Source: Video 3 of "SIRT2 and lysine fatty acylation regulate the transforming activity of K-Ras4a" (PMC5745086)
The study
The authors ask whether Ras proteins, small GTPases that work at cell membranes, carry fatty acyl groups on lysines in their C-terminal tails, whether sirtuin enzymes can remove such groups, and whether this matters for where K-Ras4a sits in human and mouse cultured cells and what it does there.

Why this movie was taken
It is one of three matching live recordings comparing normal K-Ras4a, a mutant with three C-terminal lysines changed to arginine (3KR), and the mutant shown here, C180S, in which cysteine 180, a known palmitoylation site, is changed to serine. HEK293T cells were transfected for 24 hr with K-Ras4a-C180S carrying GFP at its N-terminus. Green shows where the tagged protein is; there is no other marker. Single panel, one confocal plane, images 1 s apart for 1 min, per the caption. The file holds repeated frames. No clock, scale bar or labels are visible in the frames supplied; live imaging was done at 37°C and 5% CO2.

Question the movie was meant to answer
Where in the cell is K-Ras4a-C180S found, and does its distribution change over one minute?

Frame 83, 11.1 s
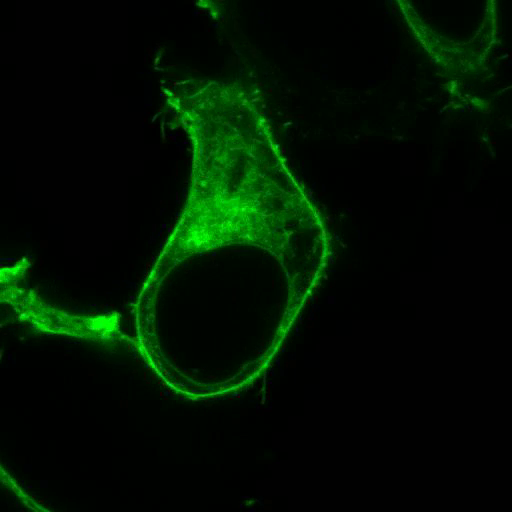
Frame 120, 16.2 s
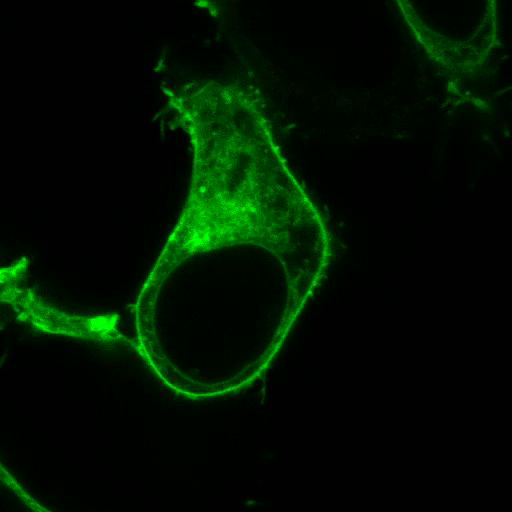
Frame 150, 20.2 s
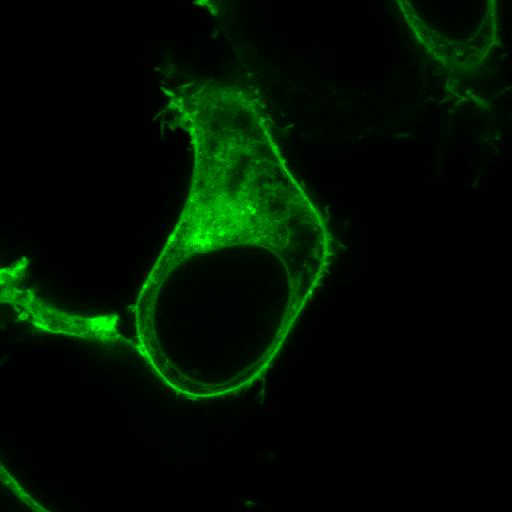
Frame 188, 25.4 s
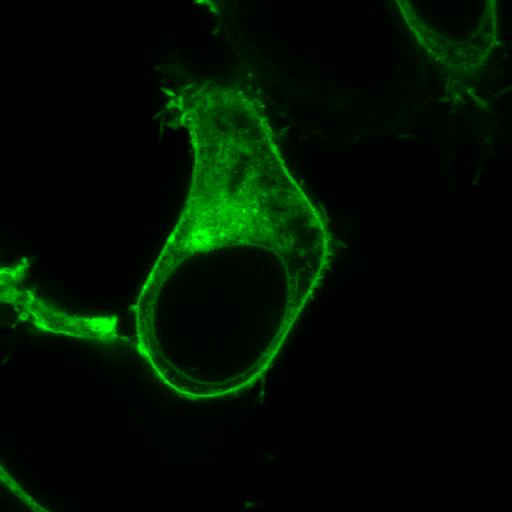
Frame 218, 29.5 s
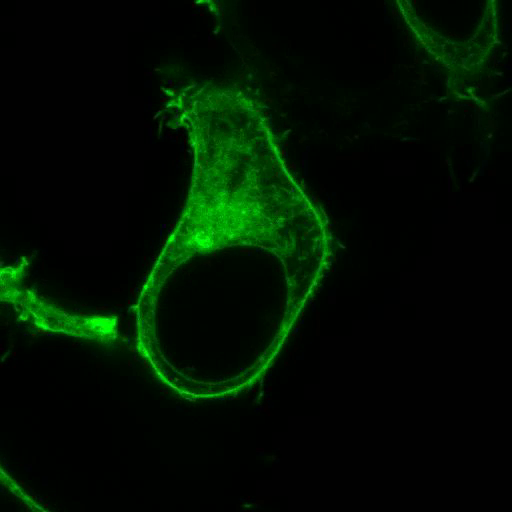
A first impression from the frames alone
One perinuclear membrane site matures from a loose patch that opens and closes into a round, stable ring around a K-Ras4a-C180S-poor core. Seen: at a fixed site the signal gathers into a patch by about 11 s and shows a dim centre near 13.7, 22, 33-34, 39 and 46 s, closing in between. It then stays an open, increasingly round ring from about 51 to 60 s, about a twelfth of the nuclear width across. Known: recycling endosomes and Golgi elements gather around the centrosome, and Ras proteins occur on endosomes and macropinosomes. Inference: this could be the limiting membrane of a hollow organelle rounding up, or vesicles packed around an unlabelled centrosome. A site that stays fixed while its neighbours turn over fits a centrosomal position. Slow axial drift bringing the equator of a static sphere into focus would also give a late stable ring.

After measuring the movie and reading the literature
A dim-centred ring beside the nucleus
In one cell making a palmitoylation-site mutant of K-Ras4a, a bright patch beside the nucleus has a dim centre that is clear in the last ten seconds and fainter earlier, so it may be a lasting structure seen better at the end, and its formation during the minute is not shown.

Two tests the claim needs cannot be run here: a z-stack to control focus, and markers to identify the structure. This is one site in one cell, with no second movie of the mutant.

K-Ras4a-C180S lacks a palmitoylation site and, in this HEK293T cell, much of it lies on internal membranes beside the nucleus. The first reader saw one spot go from a loose patch that opens and closes to a stable ring.

A ring is there at the end. In the last 10 s its contrast is above the controls' 95th percentile in 10 of 10 seconds and no control site matches that block. I estimate it at 0.9 µm across with a 0.4-0.5 µm core, using the scale bar on the paper's still of the same cell.

The maturation is not shown. The centre is dimmer than the rim in 9 of the first 10 seconds, and dim centres can be seen at 0, 2, 5 and 8 s. The rise from first to last block is matched by 16 of 114 control sites, and the flicker is within their range. But my own alternative, a lasting structure, is only moderately supported: when dips are picked from the last 10 s, 3 of 15 controls are as strong in the first 10 s, and 2 of 15 over the first 50 s. I put presence from the start at about 65%.

Why the ring is clearer late is untested. The cell outline broadens and its upper footprint shrinks, and a blur of only 2 px would turn the late ring into the early one. Against focus, the surrounding texture does not sharpen late and the ring follows neither width nor sharpness closely. Rim saturation, up to 36%, smooths the ring's look.

Identity is inference. Position, size and a lobed, changing rim suit vesicles round a centrosome (about 45%) more than one hollow organelle (20%) or a chance gap (20%). My search for radial texture found none, but the positive control showed it would miss weak streaks.

The paper reports internal-membrane localisation of C180S and pictures the bright patch, but mentions no ring or centrosome, and its organelle markers were used with wild type and 3KR only. The nearest paper opened shows Rab11 recycling endosomes round the mother centriole; KRas is described as trapped on recycling endosomes, and non-palmitoylated NRAS gathers on Golgi, ER and nuclear envelope. What is left as new is small: this mutant may outline such a site. A z-stack with centrin and Rab11 would decide.

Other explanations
1. Static hollow organelle (endosome, macropinosome, lysosome), about 20%. For: round late ring about 0.9 µm across, fixed place. Against: rim thick, lobed and variable for most of the minute. Needs a lumen tracer.
2. Organelle that truly forms or rounds up during the minute (the first reader's reading), about 12%. For: highest contrast and steadiest ring in the last 10 s, 10 of 10 s above controls; early contrast not unique (3 of 15 controls match). Against: dim core already in 9 of the first 10 s; rise matched by 16 of 114 controls; cell outline changes at the same time.
3. Chance gap among crowded membranes, or codec effect, about 20%. For: 3 of 15 and 2 of 15 control dips do as well before 50 s; a control ran positive for 30 s against the ring's 28 s; codec blocks visible. Against: no control matches the last 10 s; 60-s mean shows a round ring.
The remaining few per cent are unnamed structures.
Not exclusive of these: focus or shape change as a contributor to the late clarity, about 50%. For: outline widening; a 2-px blur would suffice. Against: ring contrast follows width only weakly second by second (rho 0.18-0.24), texture sharpness does not follow it (rho 0.01) and does not rise late.

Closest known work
Nearest: PMC8933627 (opened): Rab11 recycling endosomes gather round the mother centriole. Same proposed geometry; differs in marker, expanded or dividing cells, no Ras. What is left as new is only that a non-palmitoylated K-Ras4a may outline such a site, unproven and in one cell.
PMC5745086 (opened; source): same cell, internal membranes; no ring, no marker for C180S.
PMC7893820 (opened): non-palmitoylated NRAS C181S on Golgi, ER and nuclear envelope; no ring in the passages read.
PMC5524651 (opened): describes KRas trapped electrostatically on the perinuclear recycling endosome; itself studies Src and Fyn.
PMC11853475 (opened): review, recycling compartment around the centrosome; no Ras found in the passages read.
PMC10845536 (opened): GFP-KRAS4A-G12D at plasma membrane, less on vesicles; no ring in the passages read.
PMC8479197 (opened): K-RAS4A review; no ring in the passages read.
PMC11930777 (abstract only): Golgi ring round central recycling endosomes, sea urchin embryos.

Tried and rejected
Radial-texture test: site not special, and a positive control showed it misses weak streaks. Second-by-second focus correlation: weak. Run-length permutation for the final 10-s run: p=0.23. Early-versus-late Mann-Whitney p=0.0002 and against 10-25 s p=0.02 favour a late rise, but successive seconds are autocorrelated (lag-1 0.55), so control sites were used. Persistence against fixed-grid controls looked stronger than against matched dips; the matched test is the fairer one and is used. Ring score in WT and 3KR: uninformative.

